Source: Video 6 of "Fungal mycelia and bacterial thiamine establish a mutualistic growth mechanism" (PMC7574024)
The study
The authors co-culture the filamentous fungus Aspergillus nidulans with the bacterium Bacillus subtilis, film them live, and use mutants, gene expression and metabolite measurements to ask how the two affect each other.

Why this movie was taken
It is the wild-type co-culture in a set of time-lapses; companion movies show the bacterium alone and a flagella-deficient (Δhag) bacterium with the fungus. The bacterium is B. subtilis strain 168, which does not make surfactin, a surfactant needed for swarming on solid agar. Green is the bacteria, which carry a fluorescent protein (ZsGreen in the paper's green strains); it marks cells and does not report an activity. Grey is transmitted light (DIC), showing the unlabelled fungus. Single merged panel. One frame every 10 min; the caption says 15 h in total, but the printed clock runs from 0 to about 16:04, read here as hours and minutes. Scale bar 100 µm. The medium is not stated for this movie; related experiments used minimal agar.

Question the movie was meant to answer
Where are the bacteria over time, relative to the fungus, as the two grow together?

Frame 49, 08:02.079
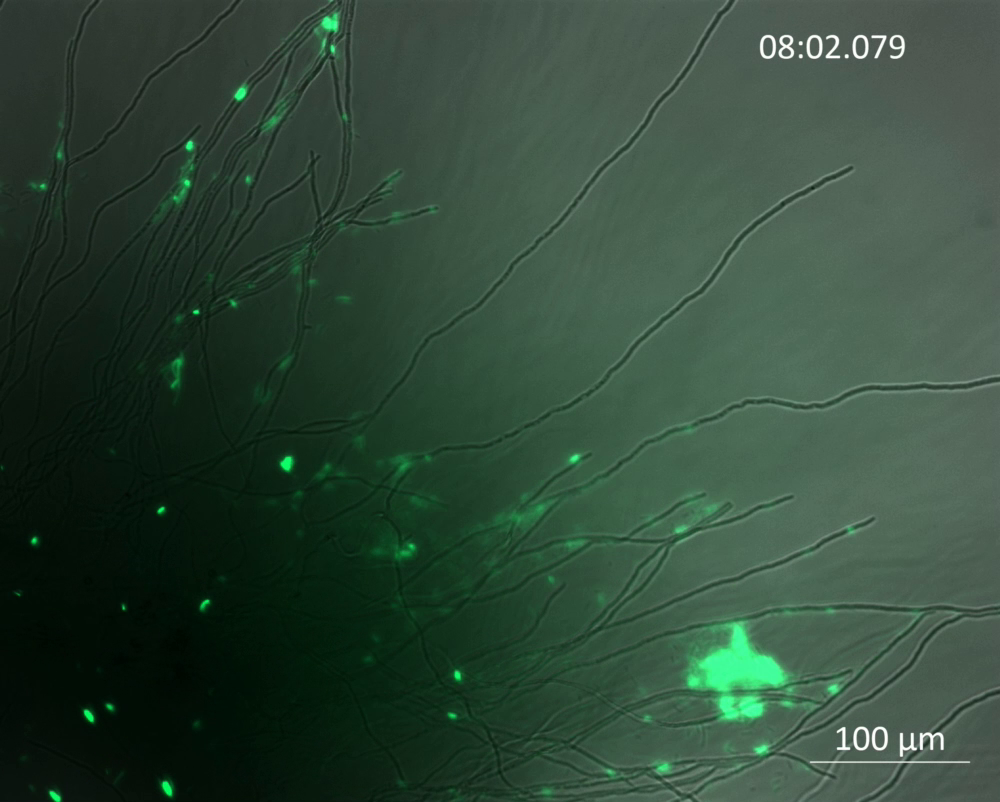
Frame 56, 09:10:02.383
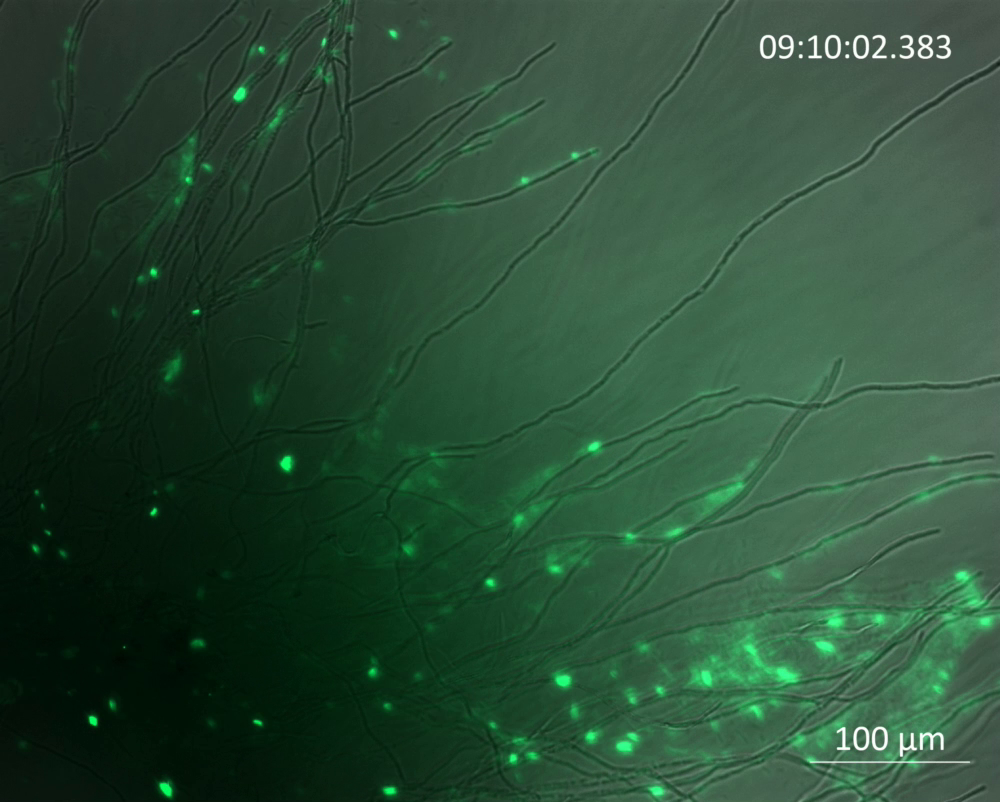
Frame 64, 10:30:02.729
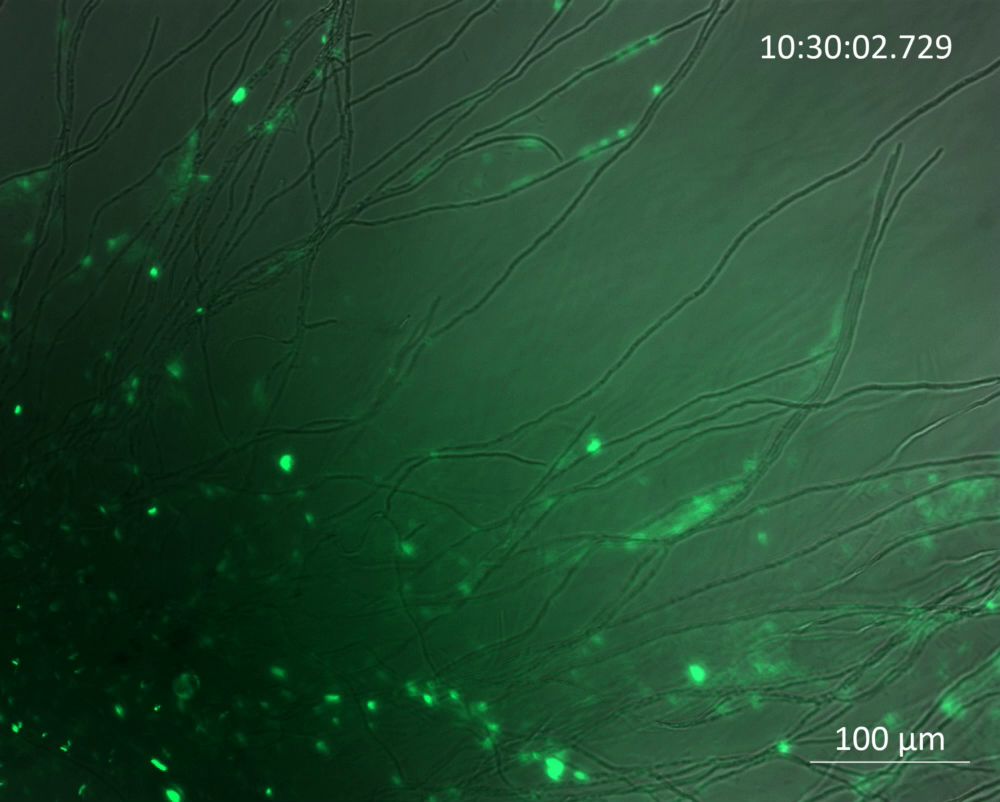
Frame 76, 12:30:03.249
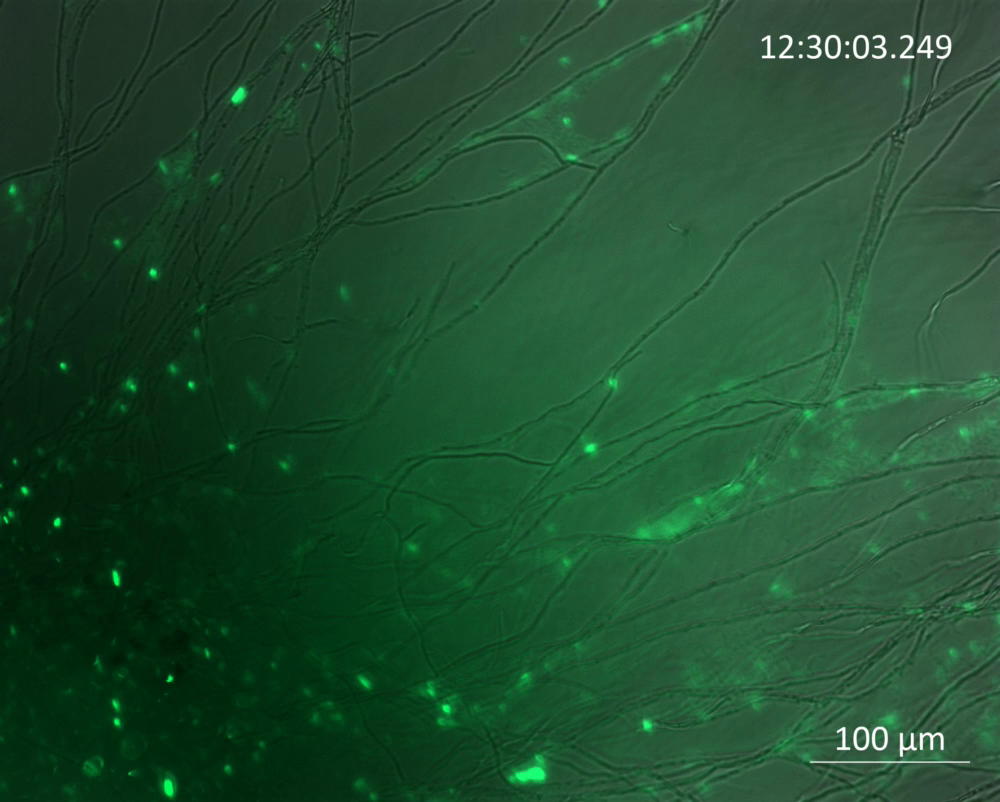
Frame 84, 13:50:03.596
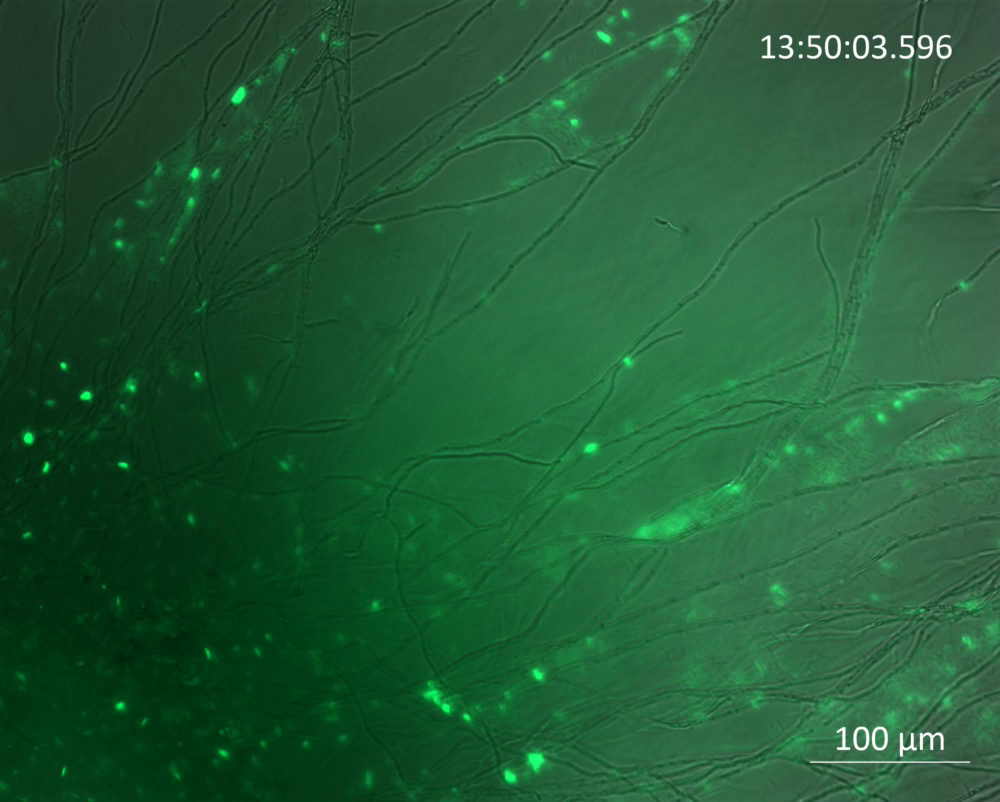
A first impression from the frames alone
Isolated single hyphae stay mostly bare while bundles and converging pairs carry the bacteria. Frames: long single hyphae cross the open sector from about 7:40 and remain nearly free of bacteria along their outer lengths for hours, while paired hyphae, corners, wedges and bundles nearby are occupied. Only a few clumps sit near them, mainly at or near crossings. Inference: network geometry, not hyphal contact as such, may set whether a hypha is a usable route, for example because a capillary film is deep enough for swimming only where two filaments lie close. A counterexample is the early patch on the single longest hypha, so the rule may depend on age or position.

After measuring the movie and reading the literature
Lone fungal threads are bare early, not always
Three long fungal threads running alone across open agar were almost free of bacteria for about two hours while linked threads nearby carried them, but two of the three later filled and other lone threads carry bacteria well, so isolation alone does not make a thread unusable.

The main limits come first. Only three isolated hyphae in one field could be followed, liquid was not imaged, and the age of a hypha relative to bacterial dispersal could not be separated from its isolation.

As the fungus spreads, pioneer hyphae run ahead into open agar and the bacteria follow unevenly. Early on the reader's observation is real. Between 7:40 and 9:20, three of three isolated hyphae were occupied over 0.4-4.9% of their length, against 10-51% on four of four linked or bundled hyphae. The bare ones were older, so they had not had less time. Sorting the network automatically by spacing agrees far from the colony (30% close-spaced, 8% isolated), but reverses near it and shows no pooled trend in frames 60-72, where segmentation is also poorer.

The claim that they stay bare holds for one of three. Hypha A was empty until a lone side branch carrying bacteria at its tip reached it; in that frame (57) A first became green, then filled around and beyond the junction while its base stayed near 1%. The outer part of C filled from frame 66. But C had already been crossed near frame 54 without filling for about twelve frames, and it had carried an early patch before that. B, crossed near frame 67, lost its bacteria within four frames. Contact thus gave prompt lasting filling in one of three events.

Isolation is not a bar either. The branch that supplied A was itself single. The tightly paired outer part of the lead pair was empty through frame 61. In Video 9 a lone hypha was bare to frame 98 and half covered at frame 115. In Video 10 lone leading hyphae carry bacteria while wide curved-edged films fill forks, and Video 1 shows cells along a thin branched hypha. Without flagella (Video 8) nearly all hyphae are bare, so geometry is untestable there.

The best reading, inferred, is that spacing affects how many bacteria a place holds, while supply from a populated route decides whether they arrive. Birth time before bacterial dispersal is a serious rival.

The paper says density on the mycelium is not uniform, pictures bacteria on single hyphae (Fig 2D) and in forks (Fig 2E), and proposes that surface tension holds swimming water around hyphae. Contact with a hypha's liquid layer is already known to start colonisation. What remains new is one clear case of hypha-to-hypha supply.

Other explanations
1. The first reader's rule, that only closely spaced filaments hold a film deep enough to swim in: as a strict rule about 7%. For: wedges, and the trend beyond 420 µm in all three periods. Against: branch U, lone hyphae in V1, V9, V10, a tight pair bare, reversed trend nearer the colony at frames 48-57 and 60-72. A graded version is part of the best explanation.
2. Birth time and source only: A, B and C grew out largely before bacteria dispersed (frames ~36-47), later branches carried cells at their tips. About 25%. For: green follows the advancing tip on U and U3. Against: old A and C filled later. Untested: no isolated hypha born late in the same sector was traced as a match.
3. Hypha-specific surface wetness or height: about 9%. For: B stays bare after being crossed. Nothing measured.
4. Detection artefact (haze, scaling, dim single cells): about 4% as main cause. Against: the same detector finds dots on neighbouring hyphae in the same frames and on A after frame 57.

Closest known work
Nearest opened paper: PMC5780524 (passages). Serratia swims in liquid layers on Mucor hyphae, and colonisation starts when a colony touches the liquid layer of hyphae growing near it. Same: liquid contact, then colonisation. What is left as new: a bare hypha gaining bacteria from another hypha, seen promptly once.
PMC7574024 (source, opened in part): uneven density, single-hypha travel and fork filling. Differs: no spacing analysis.
PMC12718235 (passages): film thickness thought to restrict movement and to vary. Differs: measures speeds.
PMC13637486 (keyword passages; little returned): liquid films on Pythium hyphae.
Abstract openings only, from search: PMC9476585 (film thickness and transport on abiotic devices), PMC4725831 (flagellar motility controlled by film thickness and connectedness on rough surfaces, the closest physical principle), PMC9239063 (liquid films around single air-exposed hyphae).
Four searches returned no paper whose title or opening describes occupancy against hyphal spacing.

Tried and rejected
Low-threshold segmentation traced double lines and was discarded. The gap map is usable early but fuses the tight pair later, so the frames 60-72 result is weak evidence either way. The first kymograph run gave no output and was repeated. A general 'contact triggers filling' claim was dropped after counting the events: 1 of 3. No permutation test was run, because the real sample is three isolated hyphae in one field. Microcolony dominance was checked by excluding the lower right.

